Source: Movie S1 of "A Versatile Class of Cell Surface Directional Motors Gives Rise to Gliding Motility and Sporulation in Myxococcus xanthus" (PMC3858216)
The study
The authors use genetics and live microscopy to ask how this rod-shaped, gliding soil bacterium builds the protective coat of its spores. Sporulation is induced artificially by adding glycerol (0.5 M) rather than by starvation in fruiting bodies.

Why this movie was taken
Cells spotted on an agar pad do not complete sporulation, so the authors set up a microfluidic chamber in which cells stick to a carboxymethylcellulose-coated surface, in liquid, and glycerol is added directly on the microscope stage. The movie is part of the basic description of that assay. It is a single greyscale panel with one cell, dark on a grey background, apparently transmitted light (probably phase contrast) with no fluorescent marker. The strain is not stated; it is probably wild type. Playback is accelerated 720 times; the interval between frames is not given, and no clock or scale bar is visible in the frames seen.

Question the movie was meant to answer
What happens to the appearance of a single cell in the chamber after glycerol is added, and how does it unfold over time?

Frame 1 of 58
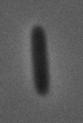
This Myxococcus xanthus cell is still a rod, the shape its peptidoglycan wall imposes against turgor. The wall lies between the inner and outer membranes, and in growing cells MreB-guided synthesis inserts new material along the flanks, keeping the width even. The sides here run nearly parallel to two rounded poles, with no constriction that would suggest division. The cell body is evenly dark because its dense cytoplasm shifts the phase of the transmitted light, so the movie reports shape and density but not wall or coat molecules directly.

In starving fruiting bodies, some cells become spores by remodelling the whole rod into a sphere, without the asymmetric division that Bacillus uses. Glycerol triggers a similar programme within hours, bypassing starvation and aggregation. Other work shows that most or all of the peptidoglycan is lost and a polysaccharide-rich coat, dependent on the Exo and Nfs proteins, takes over protection and shape. The experiment asks how one attached cell goes through that change.

The cell is about five times longer than wide, somewhat stubby for a vegetative rod, although blur widens its outline. It may be naturally short, or shortening may already have begun; one frame cannot tell, and the moment of glycerol addition is not marked.

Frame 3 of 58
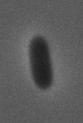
The cell has begun converting from rod to spore: it shortens by about a quarter while widening by about a third, taking its length-to-width ratio from about five to under three. The change is steady, and both poles draw inward, one nearly twice as far as the other, so the cell is not simply gliding. The flanks widen together without constriction or a local bulge.

The wall is probably losing its hold on rod shape as enzymes cut peptidoglycan and balanced replacement fails; turgor can then push the softened flanks outward. The apparent surface area stays constant, so the cell could round up by redistributing its existing envelope. A rounder body of the same surface holds more, and estimated volume rises by roughly a fifth to a third, which suggests that water enters as the wall yields, although blur makes both estimates rough. Simple osmotic shrinkage by glycerol fits poorly, since water loss should not widen the cell this much. The cytoplasm remains dark, which argues against lysis. These frames cannot show whether coat material is already being deposited.

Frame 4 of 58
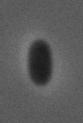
The cell keeps remodelling its whole body toward a sphere, and the pace is not slackening: in this single step it shortens by about a sixth and widens by about the same fraction, bringing its length-to-width ratio to roughly two. Both poles draw in by similar amounts around a nearly fixed centre, and the flanks now bow gently outward, making a blunt ellipsoid. This symmetry suggests that the wall is being weakened along the whole cell, probably by peptidoglycan hydrolysis; a breach at one site should instead give a local bulge. In other work, two lytic transglycosylases, LtgA and LtgB, are needed for orderly wall loss in this pathway [PMC13739271].

Estimated surface area again barely changes, so the envelope could be redistributed without much net loss. Estimated volume edges up again, as rounding at constant area requires, perhaps by water uptake as the wall yields, but small width errors could produce the same result. The body stays dark and smooth-edged, so the cell has not lysed. Its long axis also turns slightly, perhaps as its surface contacts shift.

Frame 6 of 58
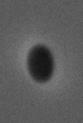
The cell has passed from a blunt rod to an ovoid, with its length-to-width ratio falling from about 2 to 1.5, and the conversion is now slowing. It shortens by just over a tenth and then by somewhat less, while most of the widening comes in the first step. The flanks have lost their straight stretch and curve continuously into the poles, so little of the cylindrical form that the peptidoglycan wall imposed remains. Probably most of the load-bearing wall has been cut or removed, and the slowing fits an envelope approaching its low-tension rounded shape, though residual wall or early coat could also resist.

The outlined area falls by about a tenth, which is what rounding at constant volume would give, and estimated volume is indeed flat. The swelling suggested by the earlier steps has therefore stopped or become too small to detect. Rounding at fixed volume leaves a little surplus surface, so the envelope may be folding, shedding membrane or contracting, but none of these is visible. The body also darkens, reflecting a thicker cell, denser cytoplasm or both, and arguing against leakage through the weakened envelope.

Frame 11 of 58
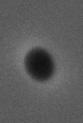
The cell is now nearly spherical, but the last part of rounding takes much longer than the collapse of the rod. Its length-to-width ratio falls from about 1.5 to 1.2 over five steps, creeping through the first four and dropping more in the last. Slow rounding is expected as a softened envelope nears a sphere, because little shape difference remains to drive it. The late, larger drop could mean that residual peptidoglycan was still holding the ovoid and then yielded, though one step is thin evidence. A cell tipping its long axis away from the surface would look shorter too, but that alone would not widen it as seen here.

The outlined area falls by a further 5% or so, again about what rounding at constant volume predicts, so the cell need be neither swelling nor losing contents. The long axis wobbles, perhaps as surface contacts shift. The body remains dark, without the refractile brightness known from mature spores, so rounding has run ahead of any visible maturation; early coat deposition cannot be judged.

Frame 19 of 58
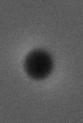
The cell is finishing its rounding slowly: its length-to-width ratio drifts from about 1.2 down to about 1.1, with the last few steps consistently rounder than the first. Its long axis swings back and forth from step to step while the cell stays in place, so the ovoid is probably rocking on a loose attachment. Lost flank contact with the coated surface could explain this, although an axis this short is hard to fix when the body is nearly round.

That rocking complicates the final rounding. The outline shortens with little widening, and in the last two steps it becomes smaller by about 7% while its centre darkens, as expected if the long axis tips toward the viewer; real shrinkage or a focus shift would also fit. The late drop I earlier linked to yielding peptidoglycan could likewise be partly orientation.

The slight elongation that remains could reflect residual wall or an early coat stiffening the envelope before perfect roundness, but neither is visible. The body stays dark and intact, with no refractile maturation yet.

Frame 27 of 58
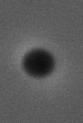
The cell holds its near-spherical form instead of rounding further or returning to a rod, so the rapid shape change is essentially over. Its length-to-width ratio stays near 1.1 to 1.2, with no sustained change in outlined area, while the long axis swings to nearly perpendicular to where it began. The cell remains in place, so a slightly ovoid body is probably turning on a loose attachment, driven by Brownian motion or flow. Without an internal landmark, small envelope deformations could look similar.

The clearer elongation returns straight after the roundest and smallest view, and the outline regains about 5% in that one step. That view was therefore probably tipping or measurement noise, and it was not the arrival at a true sphere.

A freely relaxing envelope under turgor should become a sphere, so the lasting ovoid suggests some stiffness, from residual peptidoglycan or new coat. Other work makes Nfs necessary for normal spores [PMC2875238] and the polysaccharide coat the source of their resistance [PMC13739271], but this movie shows no coat directly, and the still-dark body shows no refractile maturation.

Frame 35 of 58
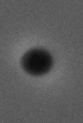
The cell stays near-spherical but goes on darkening: its contrast against the medium rises by a few percent, while its outline drifts slightly smaller, by about 2%. Its total contrast stays constant, so the same material is perhaps becoming more tightly packed, though a small focus change could contribute. Its length-to-width ratio wavers around 1.1 to 1.2, rounding briefly and then reverting. The cell therefore neither swells, as a wall-deficient cell losing control of its water balance might, nor fades as a lysing one would. Its envelope must be balancing whatever turgor remains. Residual peptidoglycan or a growing coat could share that load, but lowered turgor could also keep a soft cell intact, so stability alone does not prove that a coat is present.

The long axis now stays close to perpendicular to the original rod, wavering much less than during the earlier swing. The cell has perhaps settled into a new surface contact.

Spores of this type are known to become bright in phase contrast [PMC2875238]; here the body changes the other way, so any coat assembly or drying of the core has not yet produced visible refractility.

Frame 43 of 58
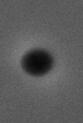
The cell slowly condenses instead of simply resting. It narrows across its short axis by about 2% while its long axis keeps its length, so the length-to-width ratio creeps from about 1.15 to 1.2, and the body darkens a little more. Blurring or sharpening of the image should alter both axes alike, so narrowing in one direction is probably a real change in the envelope or a slight roll of the cell. Loss of water and tighter packing of the cytoplasm would explain both the narrowing and the darkening, but the movie does not measure density directly.

The long axis hardly tilts at all, still close to perpendicular to the original rod. The cell may be firmly settled in a new surface contact, or its envelope may be fixed in shape.

The small elongation has now outlasted the rod's collapse several times over and is increasing, so it is not the slow tail of relaxation. More probably something in the envelope holds it, either leftover peptidoglycan or newly laid coat. Coat polysaccharide could be accumulating without altering the outline, since a thin hydrated layer would add little contrast here. A sporulating cell from the same study, four hours old, is likewise dark and ovoid, so the lack of refractility does not mean that coat building has stalled.

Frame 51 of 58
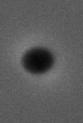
The cell is close to steady: it holds its ovoid form without swelling, fading or stretching back toward a rod. Its length-to-width ratio sits at about 1.2, its long axis keeps its direction to within a degree or two, and only a slight further narrowing and darkening continue the slow condensation.

Holding this shape is a weak test of the coat. In other work, cells that cannot deposit coat polysaccharide still round up, into pseudospores without resistance [PMC13739271], and an *nfs* deletion mutant makes misshapen, non-refractile spheres during starvation and leaves no resistant spores after glycerol [PMC2875238]. Becoming round therefore does not require a working coat, whereas keeping a smooth, regular outline fits one. Residual peptidoglycan or low turgor could give the same stability. The elapsed time here is uncertain, so a later failure of the envelope cannot be excluded. The body remains dark, so the movie still shows a completed shape change without visible refractile maturation.

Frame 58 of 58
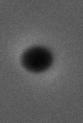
The cell ends the movie without further clear change, still a dark, intact, slightly ovoid body with a length-to-width ratio near 1.2. Its outlined area and axis vary no more than the flicker between neighbouring frames, and it stays attached at nearly the same place.

Across the whole movie, glycerol-induced morphogenesis therefore has a fast and a slow phase. The rod collapses quickly, within about the first tenth of the frames and nearly complete by a fifth. The near-sphere then lasts, but slowly condenses: between about frame 15 and the end its short axis shrinks by some 7%, its long axis hardly changes, and its contrast against the medium rises by about 15%. The fast phase probably reflects loss of the wall's hold on rod shape. The slow phase fits a cell losing water and packing its cytoplasm inside a stiffening envelope, as coat replaces wall, though residual peptidoglycan, a slow roll or some focus drift could contribute.

The movie shows that rounding needs neither division nor neighbouring cells in view. Without refractility, a coat marker or a resistance test, it does not show that this cell became a mature spore.

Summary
A growing Myxococcus rod keeps its shape because peptidoglycan resists turgor. Other work shows that glycerol spores contain no detectable peptidoglycan [PMC8144978] and that their resistance comes from a polysaccharide coat [PMC13739271]. This cell began as a rod about five times longer than wide (frame 1), shortened and widened from both ends by frame 3, and was ovoid, with a ratio of about 1.5, by frame 6. This collapse without a local bulge probably reflects wall breakdown along the whole cell. Rounding then slowed, reaching about 1.2 by frame 11 and 1.1 by frames 16 to 19. From then to frame 58 the cell stayed near-spherical but was not static. Its long axis swung nearly perpendicular to the original rod and became fixed there by about frame 28, and the body then slowly narrowed across its short axis, returned to a ratio of about 1.2 and grew darker. It neither lysed nor divided, nor did it return to a rod or become refractile. A new coat could explain this stability, but residual wall or low turgor could too.

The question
After glycerol, a single attached cell changes from rod to ovoid to a dark, near-spherical body. The movie answers clearly for shape: frames 1 to 6 show the rapid collapse, frames 6 to 19 the slower rounding, and frames 19 to 58 the lasting, slowly condensing near-sphere. It answers only partly for timing, because neither glycerol addition nor the frame interval is marked. In liquid cultures, cells lose their rod shape mostly within the first hour and hold a stable ratio after two [PMC13739271], so this collapse may also take an hour or two. It answers only partly for sporulation, because no refractility, coat or resistance is shown; a four-hour sporulating cell in another movie of the study (Movie S4) is also dark and ovoid, so this look fits a cell still building its coat. One cell cannot tell us how typical this course is, and no untreated cell is shown to prove that glycerol caused it.

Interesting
1. The near-sphere stays slightly ovoid, its long axis nearly perpendicular to the rod's and steady to a degree or two late on (frames 43 and 58). The cell may have turned, or its envelope may have set in a new shape. The persistent ovoid is fairly certain, its cause is not. A fluorescent pole marker would separate turning from deformation.

2. The rod collapses without a visible bulge, suggesting dispersed rather than local wall cutting. I am moderately confident, since blur could hide small bulges. Prelabelling peptidoglycan with fluorescent D-amino acids would show where it is lost, and mutants lacking LtgA or LtgB, transglycosylases required for this wall loss [PMC13739271], could be filmed in the same chamber.

3. The cell may swell and then condense. Assuming a round cross-section, estimated volume rises by a quarter to a half between frames 1 and 4, stays about level to frame 17, then falls by roughly 10 to 20% by frame 58 as the body darkens. Water may enter as the wall yields and leave as the spore matures. The late narrowing and darkening are fairly certain; the volumes are not, because blur, focus, rolling and surface flattening affect them. Quantitative phase imaging with three-dimensional membrane imaging would test it.

